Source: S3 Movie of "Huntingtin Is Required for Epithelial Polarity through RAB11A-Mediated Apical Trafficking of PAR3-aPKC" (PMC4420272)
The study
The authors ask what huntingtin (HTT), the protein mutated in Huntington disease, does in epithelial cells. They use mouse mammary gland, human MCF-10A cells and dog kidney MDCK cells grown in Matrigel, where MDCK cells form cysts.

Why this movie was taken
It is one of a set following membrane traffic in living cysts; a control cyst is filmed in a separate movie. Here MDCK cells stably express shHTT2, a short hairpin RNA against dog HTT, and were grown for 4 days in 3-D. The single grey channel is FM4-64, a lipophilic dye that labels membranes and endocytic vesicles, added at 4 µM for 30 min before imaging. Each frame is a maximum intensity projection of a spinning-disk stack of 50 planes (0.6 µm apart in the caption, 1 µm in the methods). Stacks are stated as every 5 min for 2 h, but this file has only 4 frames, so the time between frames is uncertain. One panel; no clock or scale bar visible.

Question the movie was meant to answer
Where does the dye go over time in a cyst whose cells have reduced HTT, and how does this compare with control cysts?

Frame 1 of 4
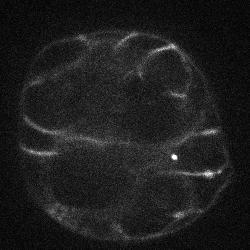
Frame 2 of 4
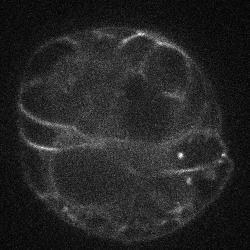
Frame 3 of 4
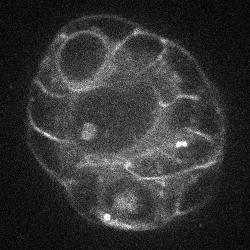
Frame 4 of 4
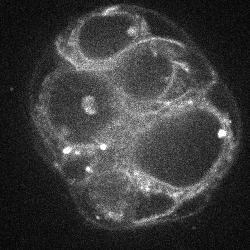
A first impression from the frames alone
Labelled bodies in dark round spaces could be nucleoli, so some apparent lumens may be nuclei. Seen: several dark spaces hold one dominant compact or hazy body, well inside the space or near its edge, and hazy cytoplasm surrounds them without a sharp bright rim. Known: nuclei largely exclude FM4-64, which stays in plasma and endocytic membranes of intact cells. Inference: one body per smooth round space resembles a nucleus with a nucleolus, so dye may have reached nucleic acid-rich or intranuclear membrane sites in damaged cells. Shed cells or debris in lumens, or nuclear envelope infoldings, are alternatives. The identity matters because counting nuclei as lumens would overstate a multi-lumen phenotype and wrongly suggest missing apical rims. No scale bar allows a size test.

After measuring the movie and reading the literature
Glowing bodies in cyst spaces are unlikely nucleoli
In one kidney-cell cyst with reduced huntingtin, bright dye-labelled bodies do sit in dark round spaces, but the spaces are wider than this paper's cell nuclei and resemble its DNA-free cavities, so debris in cavities is likelier than nucleoli, although no DNA or cell-death marker tested it.

No test in this movie can prove what the bodies are: there is one dye and no DNA, apical or death marker. The frames cannot be tracked into one another either (correlation 0.44 and 0.49). What follows is one cyst, measured, and inference from the paper's fixed cysts.

MDCK cells normally enclose one lumen. With less huntingtin the paper reports several lumens, whose apical walls do not take up FM4-64. The first reader saw bright bodies in dark round spaces and suspected nuclei with nucleoli.

Seen: all 4 of 4 named bodies are there. Three have a dark halo in the plane; the fourth touches the wall. Of 7 dark spaces measured, 4 hold the named bodies, 1 has another body at its wall, and 2 have none. The weak rim is also real: 1.06 to 1.25 in three named spaces, about 1.8 in the control lumen.

The nuclear reading fails mainly on size. The Fig 5A bar gives about 0.24 µm per pixel. All 4 spaces are at least 10 µm across their short axis. Nuclei in the paper are about 4.5-6 µm across and 6-11 µm long by eye, whereas lined, DNA-free lumens are about 11-22 µm. A swollen, dying nucleus remains possible, chiefly for the hazy lower ring in frame 3.

What the bodies are is less certain. In 2 of 5 fixed knockdown panels a lone DNA-positive sphere of about 3-4 µm sits in an otherwise clear, lined lumen. Against this, neither plain shHTT2 panel, the line filmed here, shows one in a clear lumen. Smaller bodies occur in the control lumen and in 2 of 5 spaces of the other knockdown cyst, and bright material lies outside one control cyst. Multi-space cysts after kinesin 1 loss or RAB11A-S22N show no obvious body. Shed fragments or debris are therefore the best guess; apical bulges cut in section are the main rival.

Interior brightness did not help: large spaces and small peripheral dark zones overlap (50-66 against 48-64). Rim strength did not help either, since its loss is the phenotype.

The worry about miscounted lumens does not reach the paper's numbers, which rest on apical actin in fixed cysts. Dead cells, nuclear fragments and debris in abnormal MDCK lumens are already described for other knockdowns (PMC4303893). Nothing of weight is left as new.

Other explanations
Nucleoli in nuclei: about 5% for the three larger or wider spaces, about 20% for the frame 3 lower ring. For: one dominant body per smooth space, weak rim; interior brightness does not tell lumens (50-66) from small peripheral dark zones taken as nuclei (48-64). Against: size; a body-to-space ratio near 0.45 in the lower ring is large for a nucleolus. Swollen nuclei of dying cells are not excluded by size.
Apical bulges, folds or an apical pole cut in section: about 20%. For: wall contact of the frame 4 upper body and wall bodies in S1 and S2. Against: dark halo around 3 of 4 bodies in the plane; out-of-plane contact cannot be tested.
Intracellular apical vacuoles with vesicles: about 10%. For: weak rims. Against: fixed lumens lined by PAR3/aPKC lie between several cells. Not tested here.
Imaging artefact: under 3%. Contrast is 6 SD or more in 3 of 3 bodies with a valid value, and the same bodies appear in Fig 5A.
The two open questions (is the space a lumen; what is the body) are separate, so these figures do not sum to one.

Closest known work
Nearest: PMC4303893 (opened, passages). MDCKII knockdowns of AVL9, DENND5A or NUPL1 give multi-lumen cysts or lumens with dead and/or live cells; NUPL1 lumens hold apoptotic cells, nuclear fragments and debris. Same: MDCK 3-D knockdown cysts with contents in lumens. Differs: other genes, fixed stains, no FM4-64. Left as new: only that uncommented FM4-64-labelled bodies are visible in one HTT-depleted cyst (and 2 spaces of another), which is minor.
PMC3527519 (opened, passages): luminal cell accumulation in HGF-treated MDCK cysts, 28% control, 59% and 49% with Chn1 and Chn2 knockdown. Differs: living cells filling the lumen.
PMC4420272 (source, opened).
PMC9395382 (not opened, search text only): other, dicationic styryl dyes bind nucleic acids; a lead that nucleolar staining is chemically conceivable. No hit in checks reported FM4-64 in MDCK nucleoli; title/abstract search only.

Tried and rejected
Flood segmentation leaked over the whole frame in 7 of 12 compartments; replaced by ray-based edges (30). Rays failed on the lower ring and were cut by the body in the left flank; redone with bodies masked (37), so the lower ring's rim ratio of 1.58 and body z of 1.3 in a check are invalid and not used. Interior brightness fails to separate lumens from presumed nuclear zones (30). Rim ratio cannot identify a lumen here: loss of apical label is the reported phenotype, and S2's five spaces run 1.00-1.29 (30). Micrometre sizes for S4 and S6 rejected, different crop scale; S1 sizes approximate. Fixed sizes are eye readings against scale bars, not segmentations. Tracking rejected (37).

